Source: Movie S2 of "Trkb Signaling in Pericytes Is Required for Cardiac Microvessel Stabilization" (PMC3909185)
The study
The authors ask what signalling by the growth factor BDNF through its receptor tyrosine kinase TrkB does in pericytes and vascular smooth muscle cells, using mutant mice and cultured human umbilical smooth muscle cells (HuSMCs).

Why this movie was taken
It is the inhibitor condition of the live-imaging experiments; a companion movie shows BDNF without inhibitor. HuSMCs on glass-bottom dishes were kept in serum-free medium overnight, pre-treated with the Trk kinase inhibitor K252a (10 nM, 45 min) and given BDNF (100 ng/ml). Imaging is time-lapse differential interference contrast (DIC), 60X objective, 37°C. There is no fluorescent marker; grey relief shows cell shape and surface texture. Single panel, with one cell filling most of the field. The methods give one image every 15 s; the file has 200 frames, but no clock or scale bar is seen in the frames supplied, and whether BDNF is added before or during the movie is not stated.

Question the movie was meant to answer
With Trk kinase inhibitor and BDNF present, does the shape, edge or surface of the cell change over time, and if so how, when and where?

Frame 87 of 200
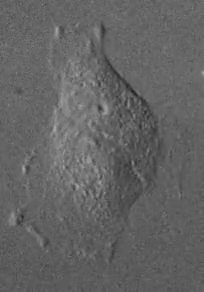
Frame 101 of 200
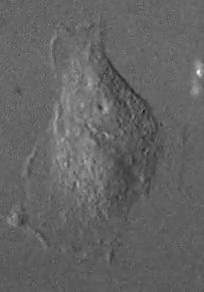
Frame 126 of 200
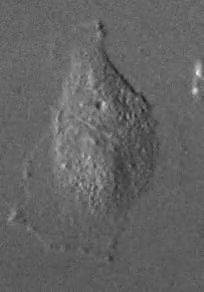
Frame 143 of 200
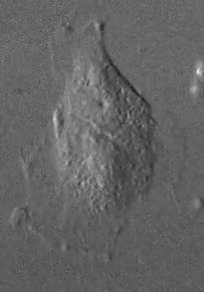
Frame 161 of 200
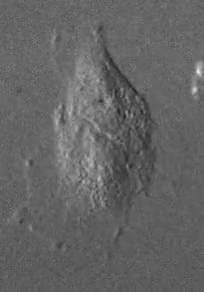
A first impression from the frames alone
One edge site repeatedly lifts and flattens folds, ending with a cup-like loop. Seen: ridges rise at nearly the same place around frames 85-112, 128-146, 156-161 and 184-196, with weaker relief between. At frames 188-194 the fold rounds into a loop with an enclosed centre, then collapses by frame 200. Onsets are about 28-43 frames apart, roughly 7-11 min if the 15 s interval holds. Inference: the site keeps a memory, perhaps a local actin-assembly hotspot with slow recovery, abortive macropinocytic cups, or a hinge that buckles each time the body shortens. Trk-independent ruffling confined to a single hinge is not explained by the background.

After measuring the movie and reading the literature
Cell edge ruffles repeatedly at one place
In the one inhibitor-treated muscle cell filmed, membrane folds rose and collapsed at least four times, and probably six, along the same short stretch of edge with no detectable rhythm, which resembles recurrent ruffling already described in fibroblasts.

Limits first. This is one cell, with no actin marker, no second inhibitor-treated cell and no untreated cell, so cause cannot be tested. My test for contraction-triggered folding found nothing, but it was too weak to count against small steps: planted steps below 3 pixels per fold were missed.

What is seen: a smooth muscle cell given K252a and BDNF does not bleb like the BDNF-only cell, yet its edge is not quiet. On the left margin, where the narrow lobe meets the broad end, a thin fold of membrane stands up and lies down. Four folds are clear, at frames 109, 141, 159 and 190; two weaker ones appear at 99 and 172. Empty background shows no such signal, focus is steady and drift small. The folds lie within about 10 pixels along the edge, roughly 5 µm.

The site is preferred but not exclusive. Of the 14 strongest entries along the whole left body edge, 6 fall here, representing 5 separate folds, and 8 fall lower down, including the strongest. The lamella margin, lower-left tip and top-left corner also ruffle repeatedly, mostly earlier. Nor is there a detectable rhythm: peaks are 2.5-8 minutes apart if frames are 15 s, no more regular than chance (p = 0.49; the four large folds alone, p = 0.16). The proposed 7-11 minute spacing does not hold.

The final cup is real, though clear only once. From frame 186 to 192 a bright wall encloses a dark centre, and an inner ring then shrinks towards the body by 199. No vesicle is seen to leave. Part of the dark centre may be a pocket opened as the lobe withdraws from a stationary margin, since the lobe edge moves from 58 to 67 pixels between frames 141 and 190. The first three folds came before that withdrawal.

The source paper reports only that K252a blocks BDNF-induced protrusions. Fig 5C shows this cell up to 15 minutes, by eye about frame 70, before the folds. Movie S1 shows blebs rather than recurring folds, in one different cell.

The nearest paper opened describes circular dorsal ruffles re-appearing at the same position on fibroblasts, typically every 5-6 minutes. A smooth muscle paper calls PDGF-induced ruffles transient. I infer ordinary recurrent ruffling as most likely, with buckling a live rival. Local memory, and any effect of K252a or BDNF on these folds, are untested.

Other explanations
1) Mechanical hinge buckling as the lobe withdraws (about 0.27; raised because my test was too weak to exclude it). For: the outer margin stays at x about 51-53 while the lobe edge above it moves from 58 to 67 px between frames 141 and 190, opening a dark pocket that may form part of the late loop. Against: at frames 99, 109 and 141 the lobe edge had hardly moved (58.6, 57.3, 58.3), and retreat was not faster at onsets (p = 0.83). But planted steps of 2 px were missed (p = 0.15) and only 3 px per onset was detected (p = 0.04), so smaller steps are not excluded.
2) A local memory or special hotspot (about 0.07). For: preferred position. Against: other sites ruffle repeatedly, no regular rhythm, no marker.
3) Abortive macropinocytic cups: compatible with the leading account. For: one shrinking ring. Against: no vesicle seen leaving; no dextran.
4) Focus, drift or codec artefact (about 0.03). Against: checks.

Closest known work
Nearest: PMC4289068 (passages opened). Same: ruffles re-appear at the same position in small regions, typically every 5-6 min with recovery down to 1 min, close as rings, and form without growth factor on patterned cells. Differs: fibroblasts, dorsal, defined frequency. Left as new: only an example at the edge of one umbilical smooth muscle cell under K252a and BDNF, without a detected period.
PMC4172730 (passages opened). Same: serum-starved smooth muscle, ring closure and collapse. Differs: PDGF-induced, described as transient and not re-forming after 30-45 min.
Abstracts only, not opened: PMC8355319 (ruffle shapes that make macropinosomes), PMC5902610 (recurrent polarised dorsal ruffles as an excitable system), PMC11507850 (ruffle review). A K252a-and-ruffling search found nothing on this point.

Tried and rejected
Rejected: regular rhythm (CV no lower than chance); confinement to one site; focus and drift as cause. Not decided: triggering by contraction, because planted steps under 3 px are missed. Body-area segmentation was unstable (a few thousand to 20,000 px early on) and its correlation with relief was not used; it showed mostly small values, with an isolated 0.40 at lag -12. Searches for curvature hotspots and lamellipodial buckling gave no closer match among titles and abstracts.

